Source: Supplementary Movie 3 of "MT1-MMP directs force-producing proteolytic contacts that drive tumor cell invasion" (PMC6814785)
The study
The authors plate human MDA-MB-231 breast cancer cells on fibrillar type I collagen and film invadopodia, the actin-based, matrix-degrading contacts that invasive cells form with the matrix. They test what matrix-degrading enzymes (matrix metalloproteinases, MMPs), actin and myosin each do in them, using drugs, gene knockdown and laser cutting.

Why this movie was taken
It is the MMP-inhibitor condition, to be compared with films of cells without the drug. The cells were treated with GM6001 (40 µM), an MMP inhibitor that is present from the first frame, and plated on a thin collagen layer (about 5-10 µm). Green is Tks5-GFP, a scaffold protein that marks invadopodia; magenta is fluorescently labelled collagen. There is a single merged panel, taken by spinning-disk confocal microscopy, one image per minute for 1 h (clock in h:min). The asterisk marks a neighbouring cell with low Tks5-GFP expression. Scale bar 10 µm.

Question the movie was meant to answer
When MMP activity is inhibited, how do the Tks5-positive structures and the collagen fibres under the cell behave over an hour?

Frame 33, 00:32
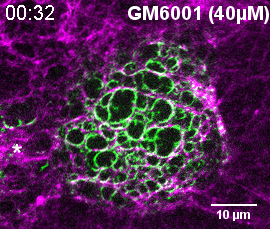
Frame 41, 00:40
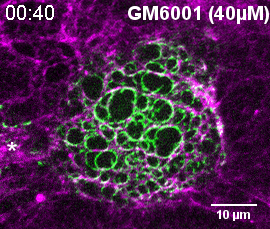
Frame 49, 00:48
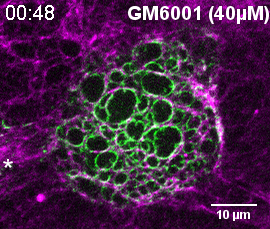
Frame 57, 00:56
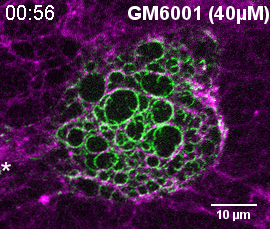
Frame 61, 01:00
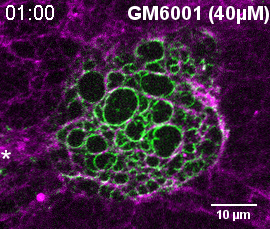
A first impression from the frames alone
A matrix opening with no clear Tks5 rim refills within minutes. Seen: a dark round opening is crisp from about 00:41 to 00:51, loses contrast by 00:56 and is barely distinguishable at 01:00, while nearby openings remain dark. Over the same period the asterisk tracking the neighbour lies nearer the movie's edge than earlier. Inference: if uncut fibres were held aside by a cell and relaxed when it let go, the hole would close elastically. This is potentially direct evidence that holes made under GM6001 are reversible, unlike holes made by cleavage.

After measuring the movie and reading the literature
The collagen hole fades but does not refill
In one film, a dark hole in the collagen near a drug-treated cancer cell seems to fill back in, but its inside stays empty while the collagen around it gets dimmer; one neighbouring hole does get smaller because a wall moves inward, for a reason the film cannot show.

What this film cannot settle comes first. It is one optical plane with no membrane label, so neither a fibre at another depth nor a cell letting go can be tested.

The reader saw a dark opening in the collagen, up and left of the main cell, fade in the last ten minutes, and suggested that uncut fibres sprang back. Three rimless openings lie there. None of the three refilled; one of the three narrowed.

NE fits the reader's words best. Its interior stays at the same dark level from frame 45 to 61. Its area grows to about 8 um2 and then changes by 7% or less in eight of ten settings; two low-threshold settings show losses of 16% and 30%. What changes is the collagen around it. The whole red channel fades by almost half over the hour. Bleaching is not the whole cause: in a ring that follows NE's wall, contrast corrected for fading still falls from 1.51 at frame 49 to 1.22 at frame 61, while NW and a Tks5-rimmed opening nearby do not lose contrast this way. So NE's wall really dims more than its surroundings. Why is untested: it may disperse, leave the plane or tilt. My first account, that the wall simply moved out of the measuring ring, failed this test. The measure can see collagen enter an opening: it jumps from 0.24 to 1.18 at frames 27-28.

C really narrows in this plane. In eight of ten settings its area falls by 44-51% from frame 53 to 61; in two it merges with the gap above in the last frame. Its upper wall moves in by 0.7-1.3 um and a gap opens behind it, so fibres moved. The cause is untested. A Tks5-rimmed opening next to it was enlarging, so squeezing is possible, and recoil is not excluded.

The reader's interpretation is not supported: no opening shown here closes after a seen release, and nothing compares uncut with cut holes. None of the five other movies opened showed refilling by eye. My automated survey missed C and is withdrawn as a background rate.

The nearest known result is in the source paper: pores stay dilated after cytochalasin D or CK-666 breaks up invadopodia. Lasting force-made changes with proteases inhibited are reported elsewhere. The GM6001 figures and supplementary figures I opened do not plot these openings. Washing cells off under GM6001, with z-stacks and a membrane label, would decide how much of such a pore is permanent.

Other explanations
Elastic closure after a cell lets go. NE: about 5%; nothing enters, but a small inward shift of the right wall (0.3 um) fits a weak version. C: about 20%; the wall moves in, but no release is seen, and it takes 8-10 min while the paper's laser recoil levels off within about 100 s. Not testable without a membrane label.
Local tilt or focus change. NE wall dimming: about 30%, since a local change would not show in the field-wide sharpness. C: about 20%. Not testable without z.
Bleaching alone. NE: rejected as the whole cause. C: rejected, its wall moves.
Neighbour leaving: the asterisk is a drawn mark; the cell edge is not visible. Cannot test.

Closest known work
Nearest: PMC6814785 (opened, source): pores stay dilated after CytoD or CK-666 breaks up invadopodia. Same: openings without intact Tks5 contacts persist. Differs: no GM6001 in that test.
PMC5635002 (opened): MDA-MB-231 traction leaves residual strain in collagen after CytoD, with some relaxation; bundles also form with MMPs inhibited. Differs: bundles, not pores.
PMC6175826 (opened): invadopodia open lasting channels without proteases. Differs: alginate-basement membrane gel.
PMC6472805 (opened): partly unrecoverable collagen remodelling, no substantial GM6001 effect on recruitment. Differs: densification.
Left as new: only that three rimless openings beside one GM6001-treated cell lasted through the end of the film and one was narrowed by moving fibres. That is too little to add to these.

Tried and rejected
Rejected: bleaching as the whole cause for NE, and the wall leaving the fixed ring as the source of the excess; the wall-following ring still loses contrast. Rejected: using the automated survey as a background rate for narrowing, since it misses C; the earlier sentence that rimless gaps narrow in films without the drug is withdrawn. Rejected: elastic closure of NE at f28, since a bright fibre moved over the spot and a dark slit stayed beside it. Rejected: the Movie 5 pore as a test of Tks5 loss. Tried: drift, repeats, kymographs, bleach prediction and sharpness, ten floor/threshold settings and wall radii in eight directions. The inside measure assumes a dark level of 17; area results hold in direction for C at floors 8, 12 and 17.

